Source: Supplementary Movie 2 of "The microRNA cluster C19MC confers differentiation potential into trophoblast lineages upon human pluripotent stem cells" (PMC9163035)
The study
The authors culture naïve and primed human embryonic stem (hES) cells under trophoblast stem (hTS) cell conditions, and compare the resulting trophoblast stem-like (hTSL) cells with hTS cells in growth, differentiation, gene expression and DNA methylation.

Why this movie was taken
It is part of a test of differentiation capacity. It shows hTSL naïve line #1, derived from naïve hES cells, cultured in medium meant to induce extravillous cytotrophoblast (EVT)-like cells. Companion movies show hTS cells and hTSL cells from primed hES cells in the same medium. Cells were seeded on collagen IV in EVT medium with NRG1, A83-01, Y-27632 and 2% Matrigel; the protocol changes to medium without NRG1 and with 0.5% Matrigel on day 3. Single-panel phase contrast, no fluorescent marker. The printed clock runs from 24 to 120 h after seeding; about 97 distinct frames suggest roughly one per hour (inferred). Scale bar 300 µm.

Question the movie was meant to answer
How do the number, shape and arrangement of these cells change, if at all, during culture in EVT medium?

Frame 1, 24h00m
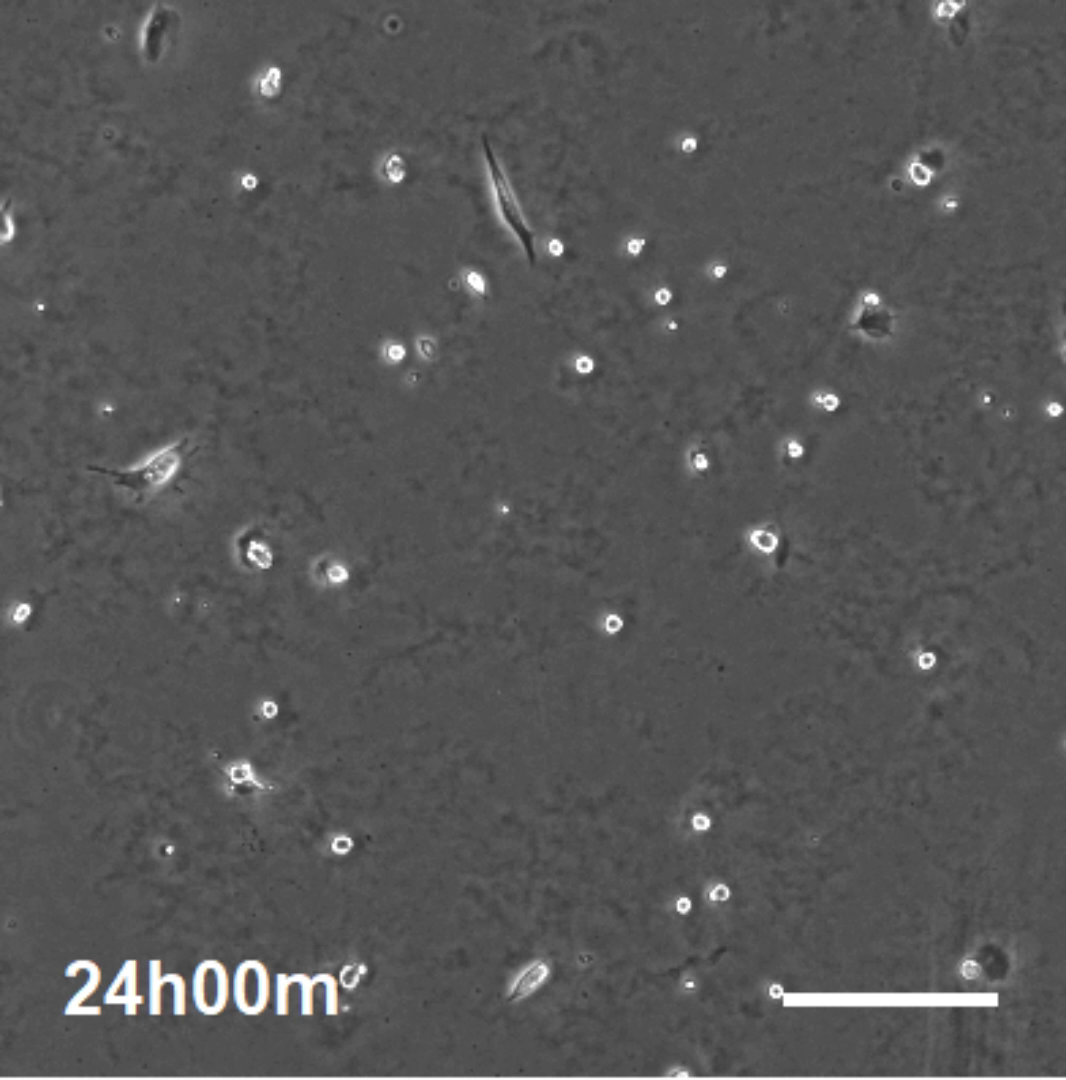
Human trophoblast progenitors can leave the epithelial layer of the placental villus and become extravillous trophoblasts, which loosen their cell-cell contacts, elongate and invade the uterine wall. This culture asks whether trophoblast stem-like cells made from naïve hES cells can do the same. Collagen IV gives their integrins a substrate, and dilute Matrigel adds laminin-rich matrix. NRG1 signals through ErbB receptors, and Y-27632 inhibits ROCK, easing actomyosin tension so that single cells survive and spread. A83-01 blocks TGFβ-family receptors, but its effect is not simply permissive: in hTS cells it lowered HLA-G, made single mesenchymal EVTs rare and raised cell number (PMC10176266). With no marker, shape and arrangement are the only readouts here; they cannot prove EVT identity.

At 24 h the population is sparse, with the cells mostly single. Only a few have clearly spread: one is a spindle nearly 200 µm long, and another extends several thin processes. Some others have a small, thin skirt beside a rounded body, probably early or partial attachment. Most remain compact and phase-bright, meaning they are barely spread; phase contrast in one frame cannot separate live, unattached cells from dying ones, and the smallest specks are probably debris. No epithelial colony is present. The few elongated cells could be early responders, or simply isolated cells spreading under ROCK inhibition.

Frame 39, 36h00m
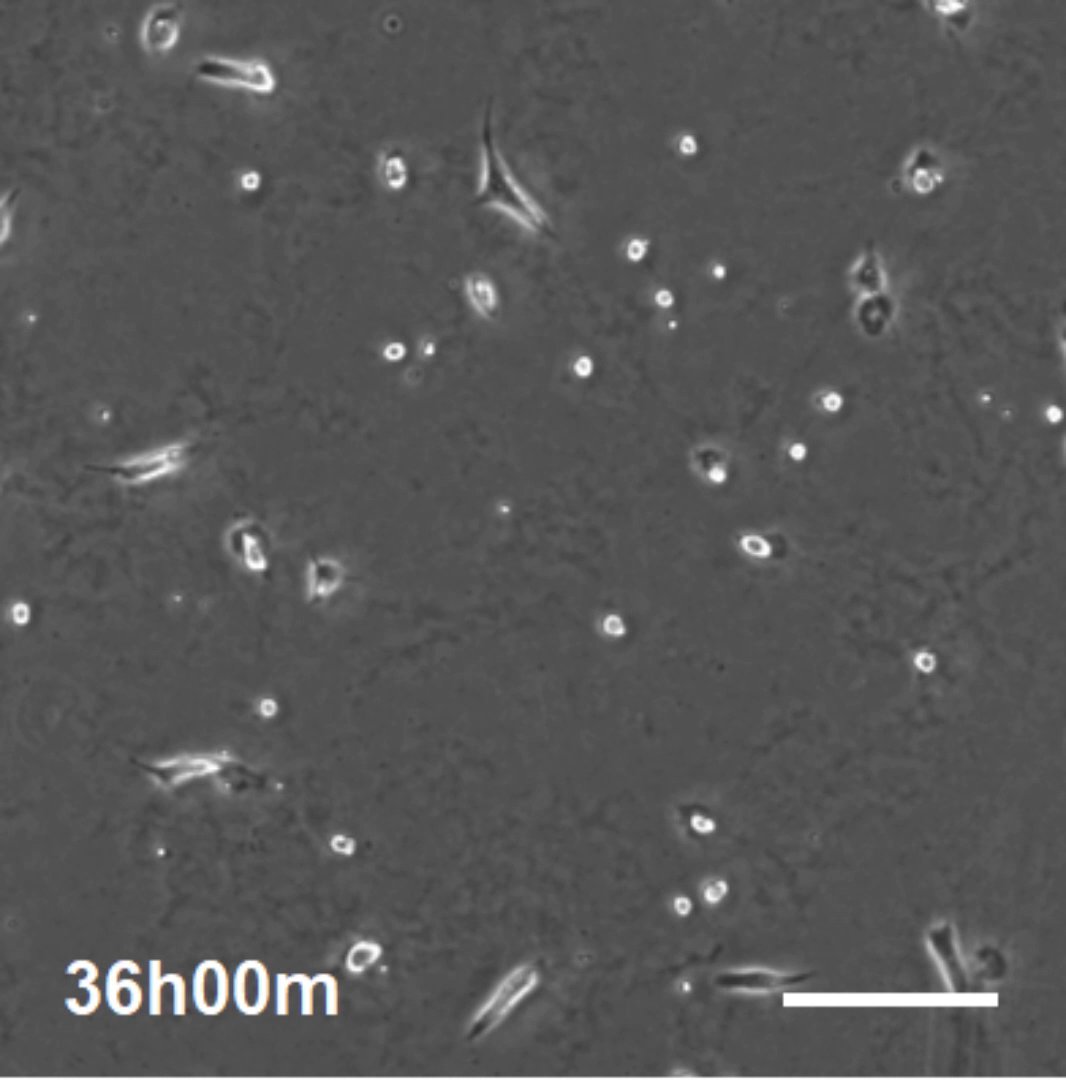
More of the single cells are now gaining adhesion and polarity, so about seven are clearly elongated, against two or three at 24 h. They convert one by one: some lengthen by 30 h, another only at 34–36 h, suggesting that each crosses an attachment threshold on its own. Integrin adhesion with Rac/Cdc42-driven protrusion, little opposed under ROCK inhibition, probably drives this. The state is still reversible: one cell spreads by 28 h, rounds at 30 h and spreads again by 32 h. The original spindle grows a third process by 32 h, so its axis is still being remodelled.

A correction: some of the "skirts" I read as partial attachment stay put while the bright cell elongates away, so they are probably matrix, cell remnants or a separate flat cell.

I see no clear division, and many compact cells barely move, so the change comes from shape rather than growth. It fits early EVT-like conversion, but delayed spreading alone could explain it.

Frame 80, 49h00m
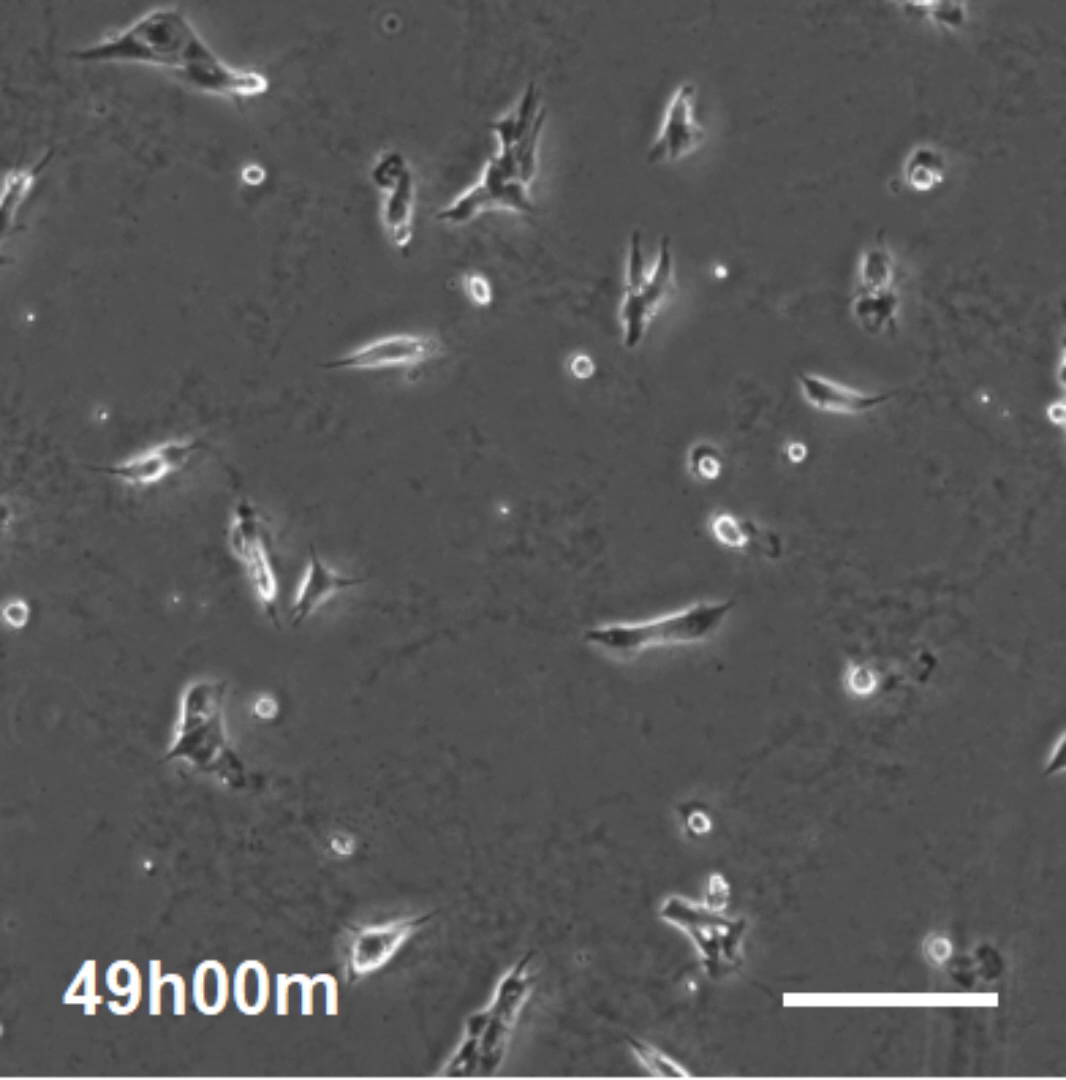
Spread, motile cells are now the majority: roughly 18 are spread or elongated, against about seven at 36 h. Conversion stays staggered but is fast in each cell. One compact cell in mid-field is round at 38 h, many-pronged by 40 h and stretched into a long bar by 47 h; two bodies show inside it at 43 h, so the bar is probably two cells in tandem. Another starts only around 44 h. Many compact cells were therefore viable and merely delayed.

The first founders are becoming groups where they stand. The original spindle pulls in at 39 h beside a bright sphere, and by 42-48 h several bodies occupy its place, although no cell arrives across the bare matrix around it. Division is the likeliest cause, though a tight doublet opening out could look similar.

Motility adds contacts too. One elongated cell enters from the upper edge and crawls inward at roughly 20 µm/h, and several neighbours meet and stay touching, though without forming a tight epithelial sheet.

Spreading can fail: one cell elongates by 40 h, then rounds and leaves a dark patch behind, which favours cell remnants for at least some "skirts". Another has stayed round since about 38-40 h, too long for ordinary mitosis, so probably detaching or dying.

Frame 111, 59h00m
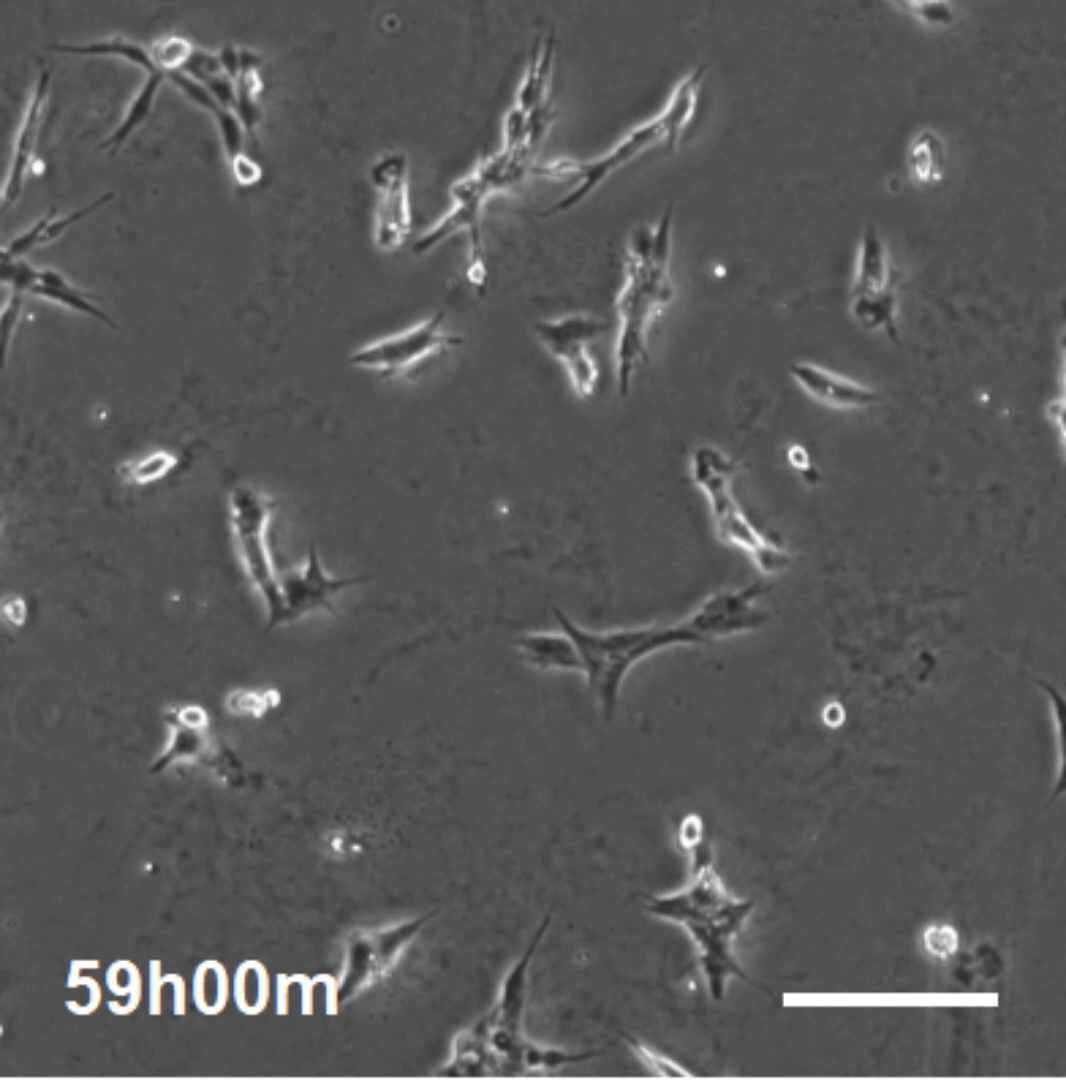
The spread cells are now remodelling faster than new ones convert, lengthening, branching and touching each other in loose chains and stars rather than sheets. Above mid-field, a compact, angular cell becomes a spindle about 300 µm long, and a process put out by the neighbouring cluster at 52 h meets it by about 56 h. Two processes also reach round cells that had barely moved. Rac/Cdc42-driven protrusion, with tail retraction weakened by ROCK inhibition, probably favours such long shapes.

Late conversion continues: a cell still round at 50 h breaks symmetry at 52 h and is many-pronged by 54 h. Others retreat, and one spindle shortens back to a compact cell.

The group in mid-field is multiplying. Its bar stretches to about 300 µm with two bodies in tandem, then parts at 56 h as the middle contracts into a ringed, bright body beside a dark one. By 57 h these have re-spread and at least four bodies lie along the chain, all descended from what looked like one round cell at 38 h, since no cell reached it across the surrounding matrix. The brief rounding suits mitosis, although contraction of a cell as the chain snaps could look alike. At the left edge, by contrast, cells plainly arrive from outside.

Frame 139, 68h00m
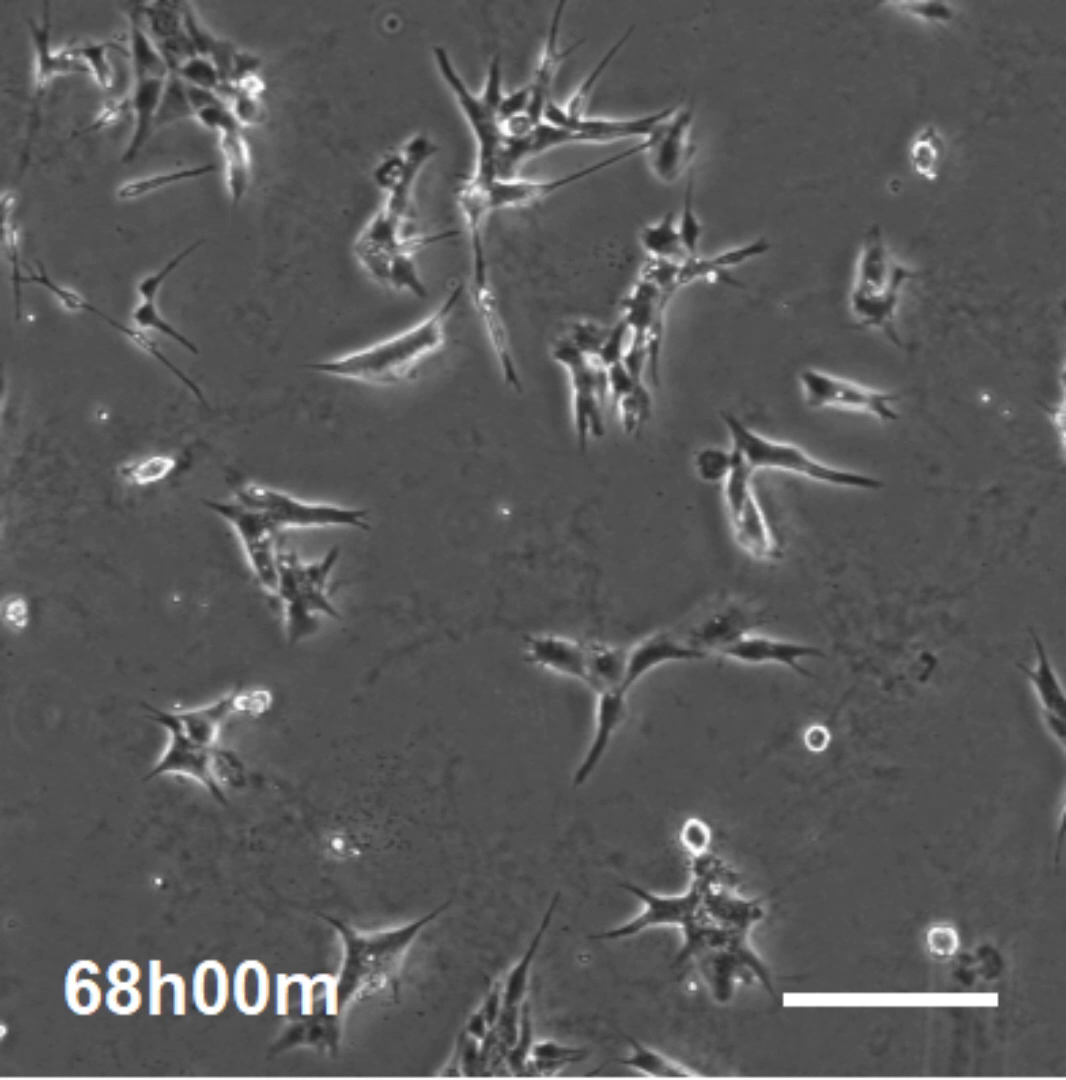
The cells are consolidating into branched, star-like networks while late converters keep joining them. A round cell right of mid-field elongates by 62 h and is a spindle roughly 230 µm long by 68 h, touching its neighbour. Below the upper cluster, a tip already extends past the bright, tethered cell before 60 h, and from about 64 h an elongated body grows out beyond it; because a bright bead stays at its rear, either the round cell is spreading or a cell from the cluster is sliding past it.

Contacts form and break. Two neighbouring groups join at their lower ends by 62 h and remain linked, yet one cluster process touches a compact neighbour at 60-63 h and is withdrawn by 65 h. Gaps persist within the clusters, suggesting local adhesion between motile cells rather than epithelial sealing.

Numbers also rise, partly by division. Near the left edge, two cells in line pull in at 64 h, one rounding to a bright sphere; three or four bodies fan out by 65-66 h and re-elongate, so a division is likely even though one of the cells had just crawled in. In the upper-left cluster, entry across the edge could also contribute. Several round cells still do not spread.

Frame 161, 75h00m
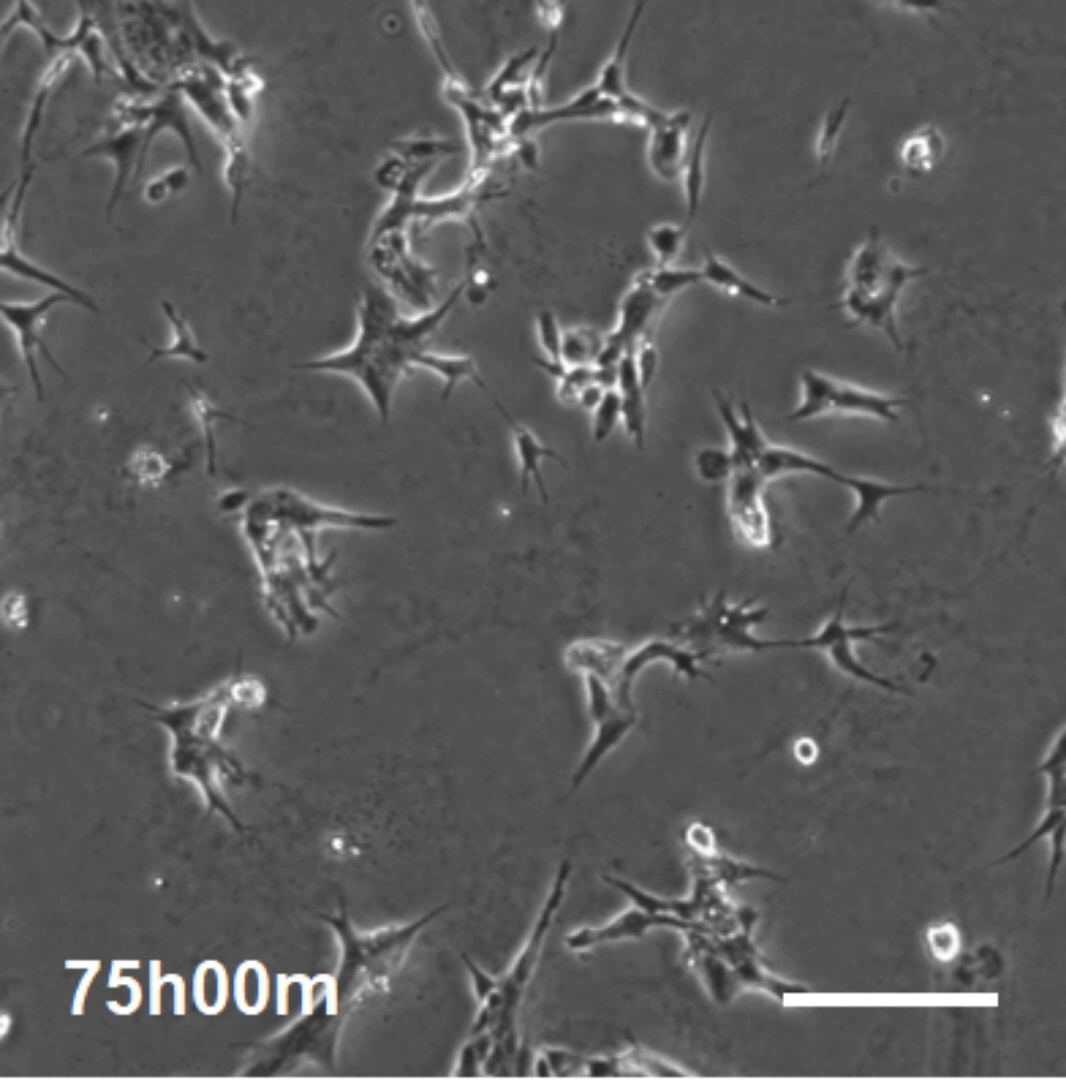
The cells are now dividing within the clusters while others crawl out. In the branched group below mid-field, the lower arm is a long spindle at 68 h, a bright sphere at 69 h and two adjoining dark bodies at 70 h, which spread into two elongated cells; the right-hand arm rounds at the same time and also ends as two bodies. Near the upper-left cluster, a small spindle becomes a sphere at 72 h and a touching pair by 73 h, still side by side at 75 h. Rounding for about an hour followed by a doublet in the same spot is what mitosis should look like at this sampling, unlike the persistently round cells; the cleavage itself falls between frames.

Cells also crawl outward trailing thin tethers: one leaves below the upper cluster, others from the two right-hand groups. Weak rear retraction under ROCK inhibition would favour such threads. A free spindle migrates toward the upper right at roughly 30 µm/h. The crescent-shaped cell or group becomes a multi-pronged star by 72 h, while a bridging cell joins two upper clusters.

Dispersal suits EVT-like behaviour, but began before 72 h, so the scheduled day-3 medium change need not explain it.

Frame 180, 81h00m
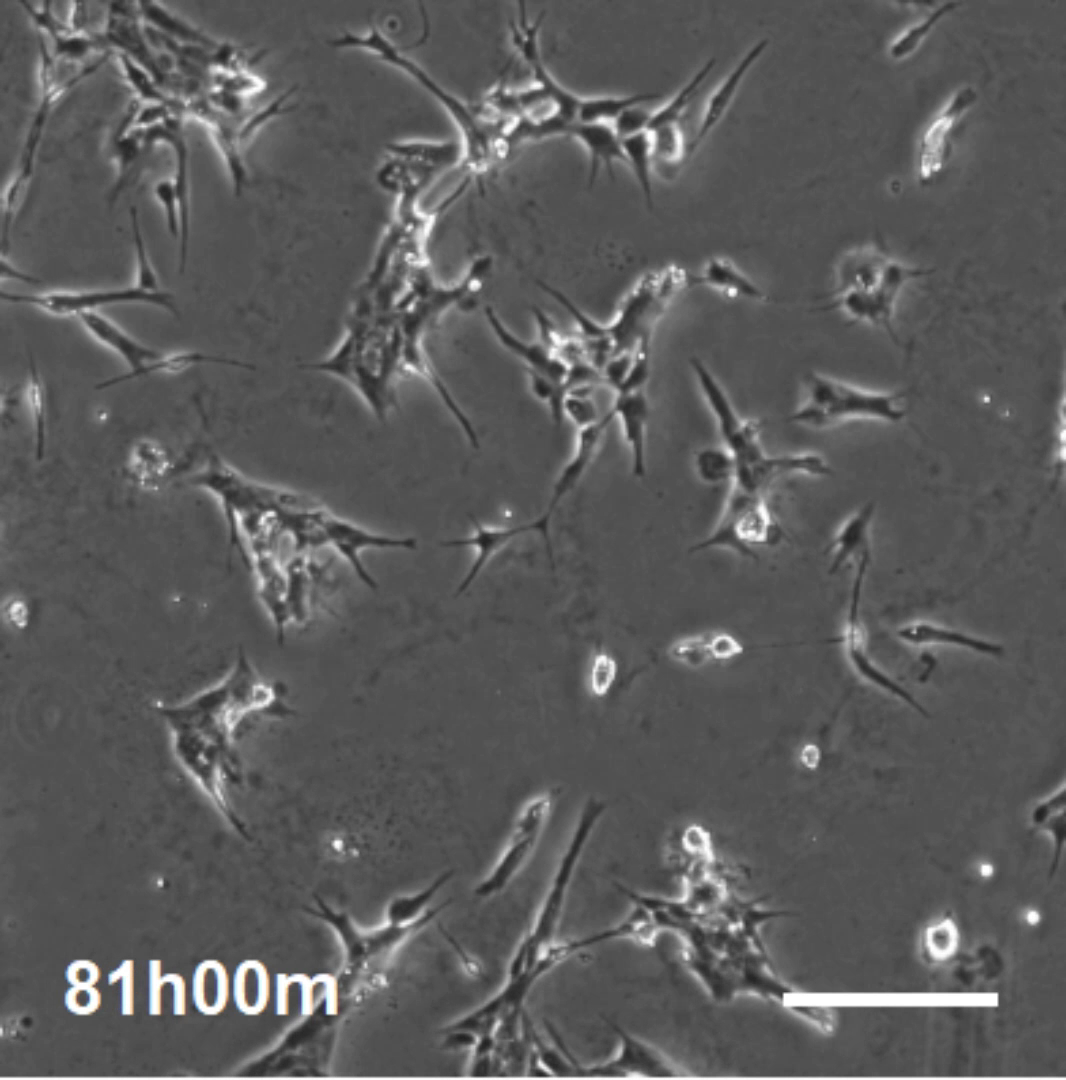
Contacts are now being exchanged: motile cells let go of one group and join another. The small cell below the upper star loses its tether by 76 h, turns, sends a process toward the right-hand cluster and touches it by 79 h; a cluster cell then extends along that bridge. The star and upper cluster merge into a continuous but gap-filled strand, and a bridge joins the two lowest groups by 79 h.

The branched group below mid-field comes apart. One cell rounds at 76 h and stays round; the elongated cells below it, products of the rounding at 69 h, pull away and are free as a spindle by 80 h, and the link to the right gives way by 81 h, leaving contracted, bright cells. That abruptness suggests release of tension at weak adhesions, so actomyosin contractility is probably not fully silenced. The cell that stays round is probably failing rather than dividing.

Near the right edge, by contrast, two spindles pull in their processes and are bright spheres by 81 h, a rounding fast enough for mitosis.

The round cell at upper right elongates only around 79-80 h, so prolonged rounding does not necessarily mean death.

